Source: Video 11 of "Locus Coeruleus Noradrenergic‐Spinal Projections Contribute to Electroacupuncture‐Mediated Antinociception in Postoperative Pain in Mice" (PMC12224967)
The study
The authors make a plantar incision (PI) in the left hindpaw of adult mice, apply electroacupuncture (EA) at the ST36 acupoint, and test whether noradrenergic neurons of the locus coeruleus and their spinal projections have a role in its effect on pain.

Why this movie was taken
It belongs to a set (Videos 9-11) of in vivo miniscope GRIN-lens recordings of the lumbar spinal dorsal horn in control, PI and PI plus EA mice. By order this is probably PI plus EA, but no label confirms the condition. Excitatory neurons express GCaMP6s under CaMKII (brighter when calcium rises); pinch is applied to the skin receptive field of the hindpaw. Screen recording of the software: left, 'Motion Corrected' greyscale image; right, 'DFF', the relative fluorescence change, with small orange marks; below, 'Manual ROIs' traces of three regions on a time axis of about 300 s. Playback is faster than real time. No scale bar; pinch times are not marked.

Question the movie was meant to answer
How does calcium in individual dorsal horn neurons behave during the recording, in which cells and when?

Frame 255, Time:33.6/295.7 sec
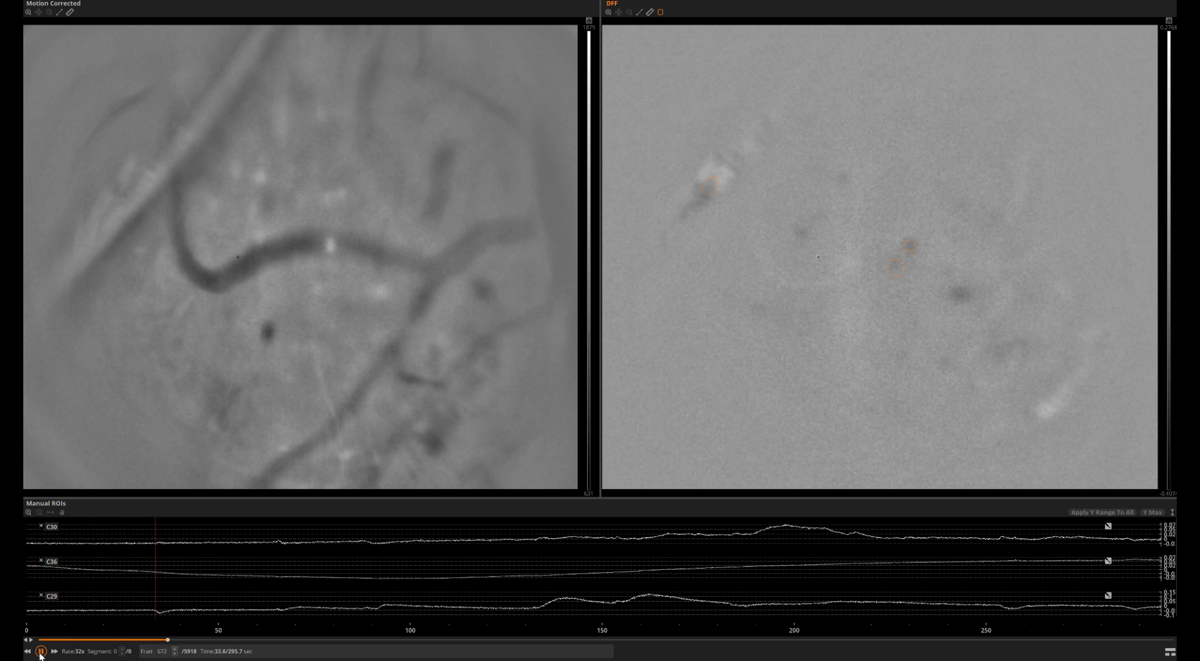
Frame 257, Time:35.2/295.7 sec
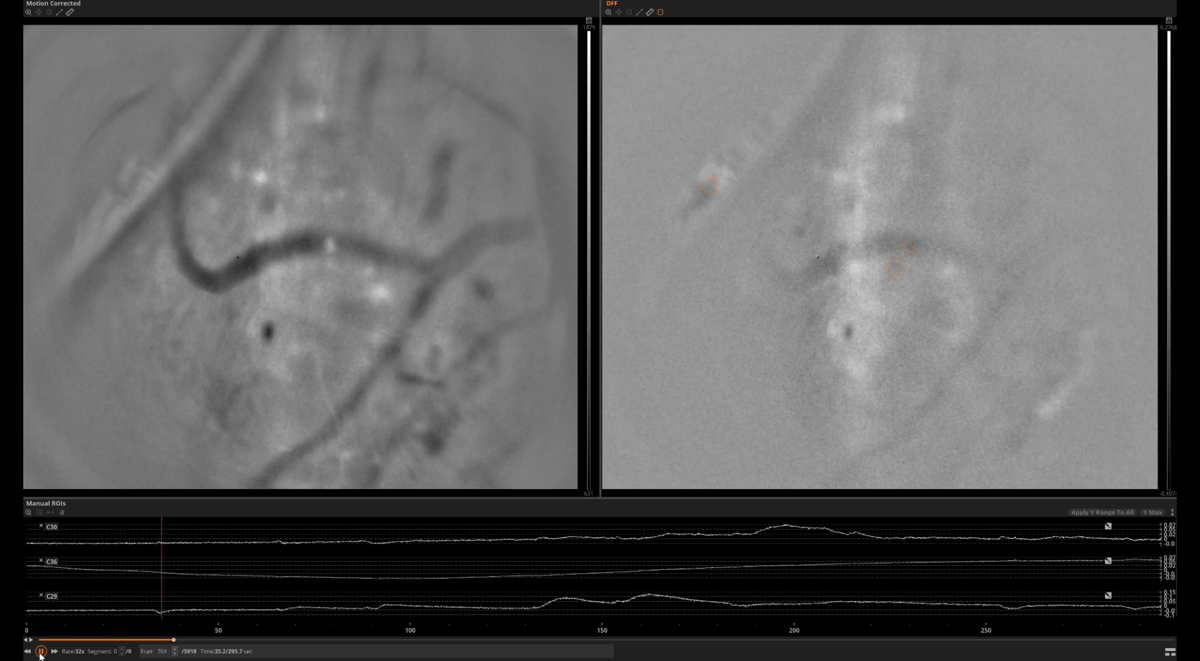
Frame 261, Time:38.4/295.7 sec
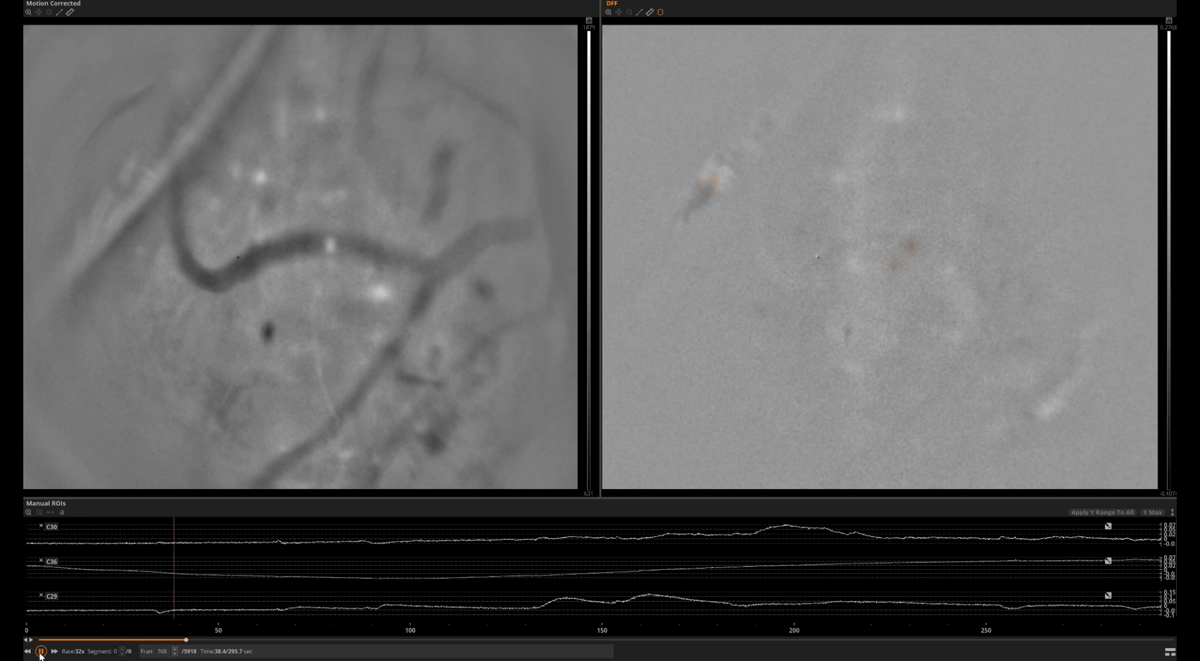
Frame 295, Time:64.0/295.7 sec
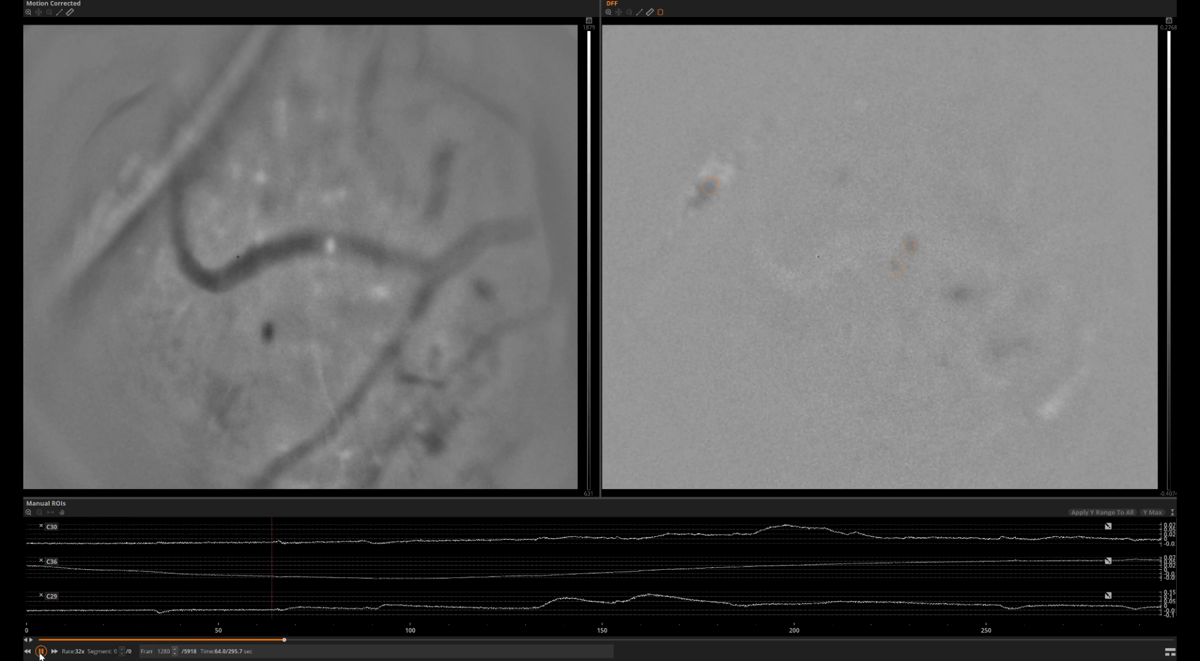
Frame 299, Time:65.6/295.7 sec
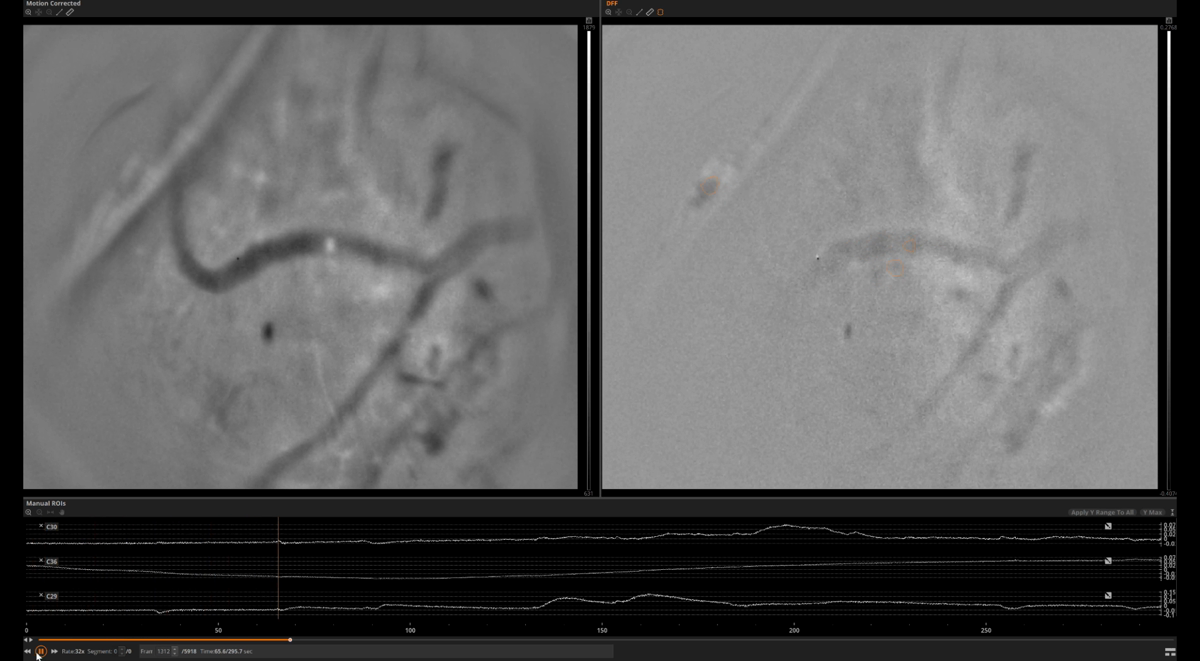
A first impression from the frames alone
Successive bursts switch on different parallel strips of dorsal horn, as if input addresses discrete longitudinal modules. Seen: at 35.2 s one narrow strip lights up with the round vessel silhouetted inside it. At about 67 s and at 91.1 s a separate parallel strip of similar orientation lights up near the branch point, while the first strip's place stays dim. The fourth burst again lies near the branch point. In the fifth and sixth bursts the first strip's place returns faintly. Known: primary afferent arbors and much dorsal horn neuropil run rostrocaudally, and body position maps mediolaterally. Inference: the strips could be neighbouring somatotopic columns recruited by slightly different pinch sites, or modules that the circuit gates in turn although the stimulus stays the same. The second possibility would be new. Caution: the strips run almost exactly along one image axis. The miniscope may have been mounted along the cord, but a sensor or optical contribution must be excluded. The cell-like spots and vessel silhouettes inside the strips favour real light from tissue.

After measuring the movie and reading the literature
Successive bursts light different strips of spinal cord
In one anaesthetised mouse, the first burst of spinal cord activity lit one lengthwise strip and the next two lit another beside it, as the known skin map would predict if a pinch landed on slightly different skin, although where and when the mouse was pinched was not recorded.

The test that would settle the cause, strip position against recorded pinch site, cannot be run: the movie and the passages read give neither site nor time. What follows is a confirmed pattern with an inferred cause.

In Video 11, 4 of 8 bursts form a single well-placed strip, in two places. Burst 1 lies at x=258 px (bootstrap 255-260). Bursts 2, 3 and 7 lie at 343, 353 and 347, overlapping one another and clear of the first. Maps agree within a burst at r=0.87-0.98, but bursts 1 and 2 agree at only 0.21. The changes are 8-15 grey levels against noise below 1. Image shift is at most 0.2 px, strips end at the aperture, the crossing vessel stays dark and cell-like spots lie inside. This is light from tissue.

Other measurements narrow the claim. The remaining 4 bursts are broad patches, 52-82 px wide, with poorly fixed peaks. In two bursts (f415, f461) the first strip's place lights at onset together with a lateral band and fades as that band grows; a third case, f599, is within noise. The panels are band-passed: in Video 9, where an apparently unfiltered panel exists, rises are over 200 px wide and nowhere negative, while the filtered panel has dark flanks. Strip width and 'dimness' between strips therefore cannot be taken at face value. A set of discrete modules is not shown.

The control movie also shows a change of place. Two of its six bursts are narrow bands, at 246 and 309 px; in its raw panel 2 of 5 successive pairs clearly differ and 3 do not. In Video 10, after incision, 1 of 5 maps differs. Videos 9 and 10 share vessels, so the total is two animals. Changing place does not need electroacupuncture; its frequency across conditions cannot be judged.

The likeliest cause, about 80%, is the skin map plus a hand-held pinch that lands differently. PMC9440908 shows that proximal skin drives lateral and distal skin medial neurons, through elongated overlapping fields; PMC4123881 finds afferent fields under 50 um wide and about 1.5 mm long. Against a simple version, Mrgprd plantar arbors are round. Varying force or touch before pinch is the main alternative. That bursts are pinches and that image vertical follows the cord are inferences.

The source paper does not report the strips in Figs 4, 5 or 7, the text searched or the supplement legends. What remains new is small: a one-photon view in vivo of strips changing place between bursts. Gating under an unchanged stimulus is neither excluded nor supported, at about 4-5%.

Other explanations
1. Gating of modules under an unchanged stimulus (about 5%). For: strip place changes under one nominal stimulus; medial then lateral at f415 and f461. Against: constancy undocumented; 4 of 8 bursts are not discrete strips; bursts 2 and 3 are offset by 10 px but overlap; darkening partly filtering; change of place also in control. Not excluded.
2. Different force, touch before pinch, or an added limb contact or reflex (about 12%; may combine with somatotopy). For: brief onset band at f415 and f461. Against: stimulus timing unknown and sampling about 0.8 s or coarser, so untested.
3. Sensor or readout columns (under 1%). For: tilt within 2 deg in bursts 1 and 3. Against: strips end at the aperture, vessel shadow, tilt in burst 2 and the other animal.
4. Motion or focus (about 1%). Against: shift at most 0.2 px, decay over seconds. Focus was not measured separately.
5. Filtering alone (about 1%). For: raw rise in Video 9 is about 5 times wider in most bursts or at least twice in all. Against: raw peak also moves, 246 to 378 to 313 px.

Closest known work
Nearest: PMC9440908 (opened, passages). Same: skin place sets mediolateral band; overlapping ellipses elongated along the cord; narrow mediolateral band after capsaicin. Differs: two-photon, ex vivo skin-cord preparation with controlled sites. Left as new: only that one-photon imaging in vivo shows whole strips changing place between bursts of one nominal pinch series.
PMC4123881 (opened, passages): in vivo pinch; fields under 50 um by about 1.5 mm; responses two segments away. Differs: abdomen, marked sites.
PMC4853475 (opened, passages): miniscope with CaMKII AAV; air puff, grooming and pinch give different spatial patterns. Differs: cell ensembles.
PMC5648527 (opened, passages): round medial plantar arbors, long lateral arbors; anatomy only, and partly against a long plantar strip.
PMC4184817 (opened, passages): flavoprotein imaging; no strips in passages read.

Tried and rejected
Could not be run: strip position against pinch site, rotation of the camera, true strip width (no raw panel or scale in Video 11).
Rejected: sensor columns and motion; suppression of one strip by another, since flanks are at least partly filtering; an effect confined to EA or PI, since control also changes place.
Came out against a wider claim: bootstrap showed 4 of 8 Video 11 bursts, and 4 of 5 Video 10 bursts, without a well-placed single strip; Video 9 row-mean peaks near 408-413 were partly bright cells, with bootstrap ranges of 32-59 px, so they are no longer counted as strips. A general medial-to-lateral wave: clear in 2 of 8 bursts, weak at f599, absent in 2, 3 and 7, not consistent in Videos 9/10. A check failed on syntax and was rerun as a check.

